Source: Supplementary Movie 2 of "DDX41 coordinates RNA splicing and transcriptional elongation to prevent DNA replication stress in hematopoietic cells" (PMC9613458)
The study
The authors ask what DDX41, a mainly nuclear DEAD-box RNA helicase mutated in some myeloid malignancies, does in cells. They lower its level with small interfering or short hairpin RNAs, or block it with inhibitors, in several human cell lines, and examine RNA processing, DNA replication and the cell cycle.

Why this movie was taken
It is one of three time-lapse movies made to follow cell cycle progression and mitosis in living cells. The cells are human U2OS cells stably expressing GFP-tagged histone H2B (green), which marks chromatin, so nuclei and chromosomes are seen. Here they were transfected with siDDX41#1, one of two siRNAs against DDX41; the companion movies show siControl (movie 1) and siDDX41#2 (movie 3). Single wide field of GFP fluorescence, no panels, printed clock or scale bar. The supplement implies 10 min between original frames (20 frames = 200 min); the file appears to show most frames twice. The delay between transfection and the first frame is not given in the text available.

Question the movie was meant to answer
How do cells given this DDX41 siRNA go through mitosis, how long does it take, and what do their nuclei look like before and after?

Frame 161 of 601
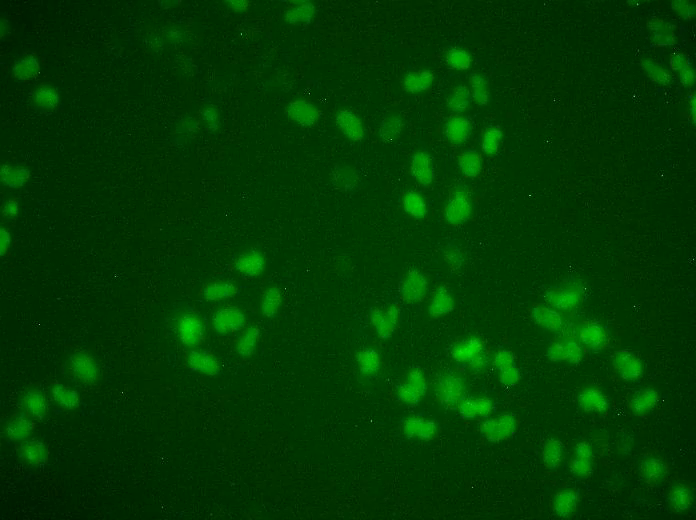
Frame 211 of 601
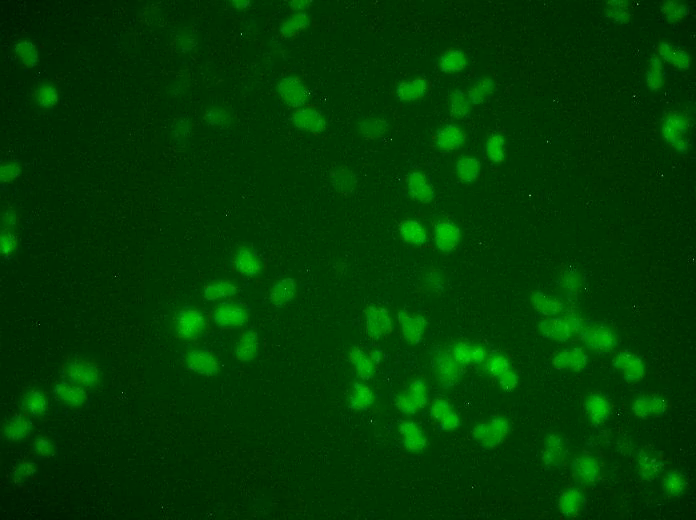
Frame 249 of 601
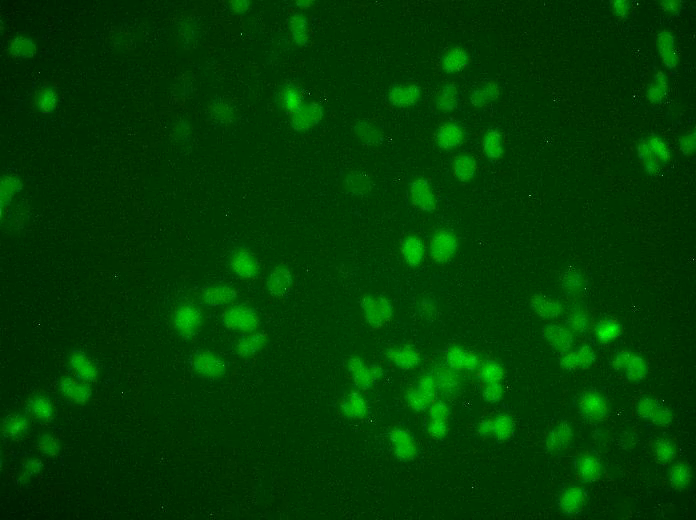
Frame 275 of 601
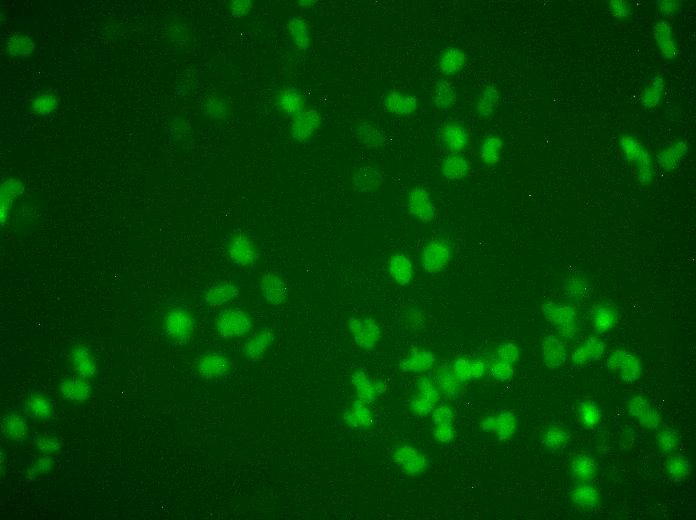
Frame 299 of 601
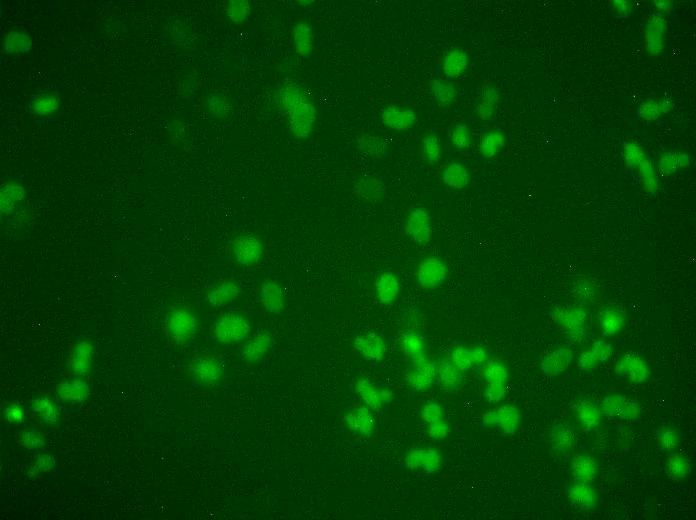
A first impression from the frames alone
Both sisters of an apparently clean division condense within about 2 h of each other, roughly 13 to 15 h after birth, and neither visibly segregates. The notes treat these as unrelated cells. Followed through the contact sheets, the two daughters born near frames 121 to 138 (one oval, one triangular) become lobed by 211 to 258. The smaller is a bright condensed body by 292. The other is ragged at 299 to 309 and a hazy ball by 326. Both then stay round to about 411 with no resolved anaphase. Shared timing and fate suggest that sisters inherit a common state, such as DDX41 level, under-replicated DNA or damage from the mother. The interval looks short for a U2OS cycle, so entry with incomplete replication, or death in mid-cycle, are both possible. The pair is a single example and the times assume each image is shown about twice.

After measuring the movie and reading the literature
Sister cells' nuclei condense hours apart, without dividing
In one of five sister pairs followed in DDX41-depleted cells, both daughters of a normal-looking division collapsed into bright balls about 13 and 15 hours later without a visible division, which probably means death, but whether they inherited a shared cause is untested.

First, what is missing. The claim of inheritance needs a comparison of many sister pairs with unrelated pairs, and a control count. Five pairs with a witnessed birth could be followed in the two knockdown movies; one shows this behaviour. Control sister fates were not scored. No marker tells death from mitosis.

The pair itself is real. The second large cell below the upper colony forms a plate around frames 111-119 and splits by 125. Its daughters can be followed at close spacing as they drift into the lower cluster and become lobed. At 10 min per image the smaller collapses at 283-285, about 13.3 h after birth. The larger shrinks raggedly from about 293 and rounds at 313, about 14-15.7 h. Neither is seen to divide; both stay compact for over 12 h and then fade. Rounding takes both out of focus, so a small anaphase could be missed.

Did they die or enter mitosis? The larger sister shrank for about 100 minutes while flat, unlike the two mothers, which condensed in 10-30 min and divided within 60-80 min. The smaller collapsed in about 20 min, which is as fast as mitotic entry and counts against this reading. Histone signal rose by only a third in each before collapse, while one control cell roughly doubled before dividing. But signal also rose weakly in surviving movie 2 cells and in one control daughter, so it cannot fix the cycle phase. Death from interphase remains the better reading, at about 65%.

Is the timing shared by inheritance? The evidence leans against a general rule. The neighbouring division gave discordant daughters: one condensed at about 28 h, the other not by the end. In three further pairs neither sister was seen to condense, one being partly cropped. Two adjacent nuclei in movie 3 condense within 10 min of each other, but their birth is unseen and they may share a cell. The intact neighbours beside the dying sisters speak against a purely local trigger. Chance is roughly 3% per pair, or 15% over five, estimated after the fact.

The source paper reports apoptosis, abnormal nuclei in these movies, and damage in daughters; I found no sister lineages in what I read. Sisters sharing death under genotoxic drugs is established: about 80% shared fate under cisplatin, correlated death times under vincristine. This is one anecdotal example of a known kind.

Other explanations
1. Mitotic entry, perhaps premature or under-replicated, with long arrest and death in mitosis, about 25-30%. For: B2's fast rounding, compact bright bodies, early timing, replication stress in the paper. Against: B1's slow ragged collapse before rounding, no plate resolved, over 12 h without exit. 
2. For the shared timing: coincidence or shared location instead of inheritance, about 50%. For: only 1 of 5 pairs; many cells condense in this movie; B1 and B2 sit in one crowded cluster; M1's daughters are discordant (A2 condenses at 435-437, about 28.5 h; A1 still lobed at 601). Against: A1 and A2 lay beside B1 and B2 at 281-315 and did not condense then. 
3. Tracking error, under 5%. 
4. Focus or display artefact for the collapse, under 5%: neighbours stay sharp and B1's integrated signal is conserved through it. 
5. Phototoxicity: possible contributor; movie 1 has fewer long-lived bright bodies (8 against 26), not a matched count.

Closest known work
Nearest: PMC6299096 (opened): colon cancer cells in cisplatin; sisters share death or survival about 80% of the time against about 53% if independent, death times correlate (rho about 0.64, 93 pairs), not explained by proximity. Same: sisters sharing death and timing. Differs: drug, cell line, and a real sample. What is left as new is one anecdotal pair after DDX41 siRNA. 
PMC6303304 (opened): leukaemia cells in vincristine; sisters' times to death strongly correlated. 
PMC12469175 (opened): inheritable states and fate lineage correlations in drug-treated cancer cells. 
PMC5364389 (abstract only): mothers' S-phase damage raises p21 in daughter G1, giving arrest. 
PMC6039982 (abstract only): lineage correlations in A549 cells under toxin. 
PMC9613458 (source; passages): apoptosis and replication defects in daughters by population assays. One search for DDX41 sister imaging found nothing relevant.

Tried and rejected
Automatic division finding gave 31 candidates in movie 2, 29 in movie 1 and 14 in movie 3; many were lobed nuclei or touching neighbours on viewing, so the sister-against-random-pair test that the inheritance claim needs was not done. Automatic forward tracks jumped to neighbours in crowded areas; A1/A2 and several control traces are not used as numbers. The first combined script returned no output. 
Other movie 2 pairs followed by eye, all against a general rule of joint death: t143 pair (born 287), both interphase to 601; t97 pair (born about 195), no condensation seen to 601, one partly out of frame; M1 pair, discordant. Other divisions were at the edge or too late. 
Withdrawn after checking: the claim that x1.3 H2B signal places death in mid-S, because the signal also rises weakly in other cells.

